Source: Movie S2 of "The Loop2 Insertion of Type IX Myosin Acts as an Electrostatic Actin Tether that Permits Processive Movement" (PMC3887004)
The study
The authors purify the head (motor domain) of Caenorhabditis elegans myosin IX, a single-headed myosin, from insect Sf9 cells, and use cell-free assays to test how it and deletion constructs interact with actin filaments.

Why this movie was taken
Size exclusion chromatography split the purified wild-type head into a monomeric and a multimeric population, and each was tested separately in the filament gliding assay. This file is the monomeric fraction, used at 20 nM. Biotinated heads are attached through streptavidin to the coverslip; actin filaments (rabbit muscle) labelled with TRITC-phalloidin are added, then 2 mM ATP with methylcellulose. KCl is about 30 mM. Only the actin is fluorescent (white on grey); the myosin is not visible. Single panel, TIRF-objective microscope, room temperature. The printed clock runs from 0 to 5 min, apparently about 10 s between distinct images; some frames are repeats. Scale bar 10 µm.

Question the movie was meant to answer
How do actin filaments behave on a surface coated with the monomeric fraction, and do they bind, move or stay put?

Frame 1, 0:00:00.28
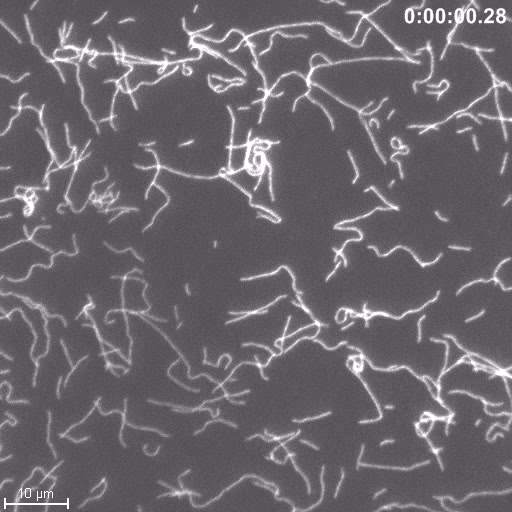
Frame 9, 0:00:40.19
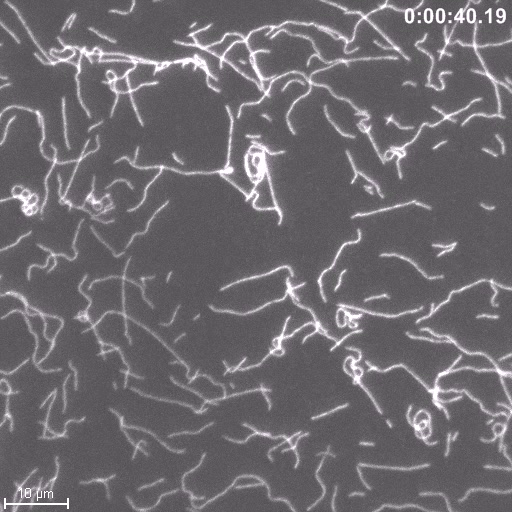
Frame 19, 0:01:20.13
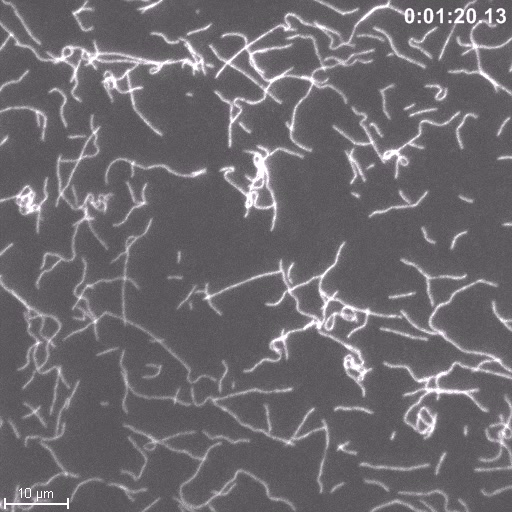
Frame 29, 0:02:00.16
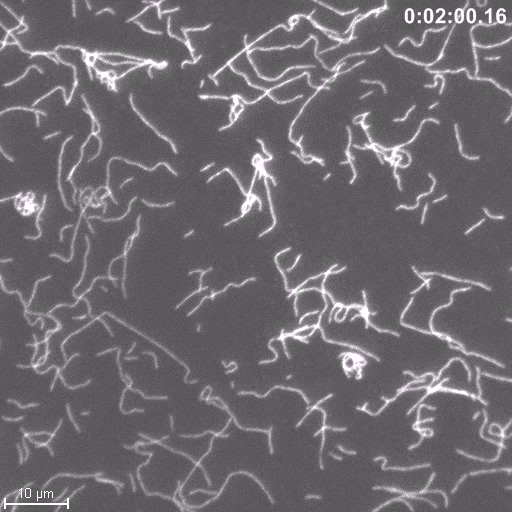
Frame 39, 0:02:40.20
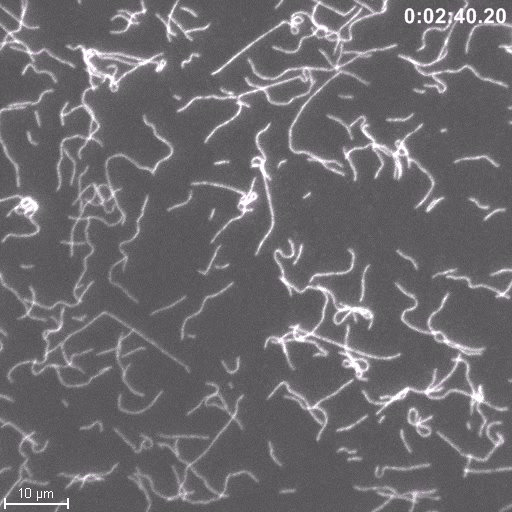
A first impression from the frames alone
Coils keep re-forming at the same few surface sites while their filaments rearrange. Frames: at 0:00 two looped knots sit one above the other in the right-hand network. Loops are still at nearly the same two places at 1:20, 2:00, 2:40, 4:00 and 5:00, although coils there tighten, open into chains and close again, and many arms glide away. The upper-right loop cluster also stays within roughly 1-2 µm of its starting place while its arms change. The notes explain coiling by each filament's front being blocked, which would predict knots at arbitrary places. Inference: the coverslip may carry long-lived trapping sites, such as clusters of inactive heads, several heads on one streptavidin or a residual aggregate, that catch passing fronts. A single long-trapped filament could also keep each site occupied.

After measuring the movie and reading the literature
Actin coils stay put without emptying and refilling
On a myosin IX surface, actin coils stay in roughly the same places for minutes, but none of the 10 most persistent sites emptied and refilled, and in the two sites that could be followed clearly a single long filament accounts for at least part of the persistence.

Actin gliding on myosin IX heads forms coils that stay put, and the first reader proposed long-lived traps on the coverslip. What cannot be tested comes first: fresh actin cannot be added to this field, heads are not labelled and filament ends are not marked, so the agent that holds filaments is unseen.

The staying put is real. Thirty-one distinct images remain after removing repeats, with little drift. Loops recur within 1 um above a density-matched null, 0.47 against 0.12 at 30 s and 0.17 against 0.07 at 200 s. The lower coil of the stack has loops in 30 of 31 frames.

'Keep re-forming' is not what the images show. None of the 10 most persistent sites emptied and refilled, and 1 of 17 did in the wider set, beside a persistent coil; the same test found emptying and refilling at 83 of 300 random filament positions. The test would miss turnover in which a new filament arrives before the old one leaves. The set of places is also not fixed: the right-hand coil drifts 2.6 um, and two of seven tracked sites start only after 50-100 s.

A single filament can be followed clearly at two of seven tracked sites. At the top one, a filament kinks and winds up beside a straight arm whose texture is stationary in a kymograph. At the right-hand one a single looped object is left alone at 140-160 s, and a second filament then joins. The other five sites could not be assigned to one filament, and the stacked coils become linked by an arm, so exchange of filaments there is open.

At the published 39.4 nm/s a filament advances about 12 um in the movie, comparable with the longer isolated filaments. Simulated obstacle-free gliding matches recurrence to about 60-100 s but gives 0-7 long-lived sites against 9. Some holding is therefore likely, though the simulation is simple and the margin over its harsher version is small. Persistence also occurs in S3, S4 and S5, so it is not special to the monomeric fraction.

The paper discusses no coils, and none of its six figures shows them. That defects or inactive motors pin filaments, which then spiral, is known. Persistence is confirmed, refilling of emptied traps is not supported, and held long filaments are the best explanation at about 70%.

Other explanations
(a) Long-lived surface traps catching successive fronts, about 15%. For: 9 sites have loops in at least 24 of 31 frames, against 0-4 (8 runs) and 2-7 (8 runs) in simulated obstacle-free gliding, so something retains filaments; excess recurrence at 200-250 s; filaments join existing coils. Against: 0 of 10 persistent sites emptied and refilled; sites shift by up to 2.6 um; recurrence decays with lag. Weak point of that test: turnover with overlap would never leave the site empty. A multimer-only surface binds no actin, which weakens the residual-multimer version only. A point defect holding one filament fits the preferred account too.

(b) Path-following in a crowded field without holding, about 10%. For: simulated snakes at 40 nm/s (path persistence 3 um) recur at 0.57, 0.40, 0.25, 0.12 at 30, 60, 100, 150 s, as much as the data up to about 60-100 s; the harsher simulation reaches 7 long-lived sites against 9. Against: a measured stationary arm beside a growing coil, 1 site.

(c) Bundling by the basic loop2, about 5%. For: the paper cites bundling by isolated rat loop2. Against: persistent loop sites also occur with the loop2-deleted head in S5, although crossings there inflate the count.

(d) Drift, repeated frames or display artefact: excluded for persistence.

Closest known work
PMC12056559 (opened, passages): simulated filaments pinned on a motor bed. It states that surface defects or inactive motors can pin filaments, giving spiralling, swirling and beating, and cites Bourdieu et al. 1995, 'Spiral defects in motility assays' (not opened). Same: held filament, continued push, local coil. Differs: one end-pinned filament, fast motors, no myosin IX, no map of sites. What is left as new is only the count of persistent coil sites on a myosin IX surface, which is a detail. PMC6494787 (opened, search for buckling, looping, pinning gave no match): dead-head removal, background only. PMC3887004 (source, opened): not described.

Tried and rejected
Drift and repeated frames: rejected as cause. Filament density alone: rejected by matched null. Obstacle-free simulation: matches short-lag recurrence but gives fewer long-lived sites; crude, with exact tail-following and uniform density. Automatic speeds of short filaments (median 59 nm/s, n=64 segments in main): biased to short isolated filaments and not used for the argument; taken at face value they shorten filament memory, and the 55 nm/s simulation recurs less than the data from 30 s onward (0.46, 0.25, 0.16, 0.07 at 30, 60, 100, 150 s), which counts against pure path-following. Loop detector also counts small crossings, so S3-S5 counts are upper bounds. The kymograph arm leaves the sampled line after about 245 s, so its shortening there was not interpreted.

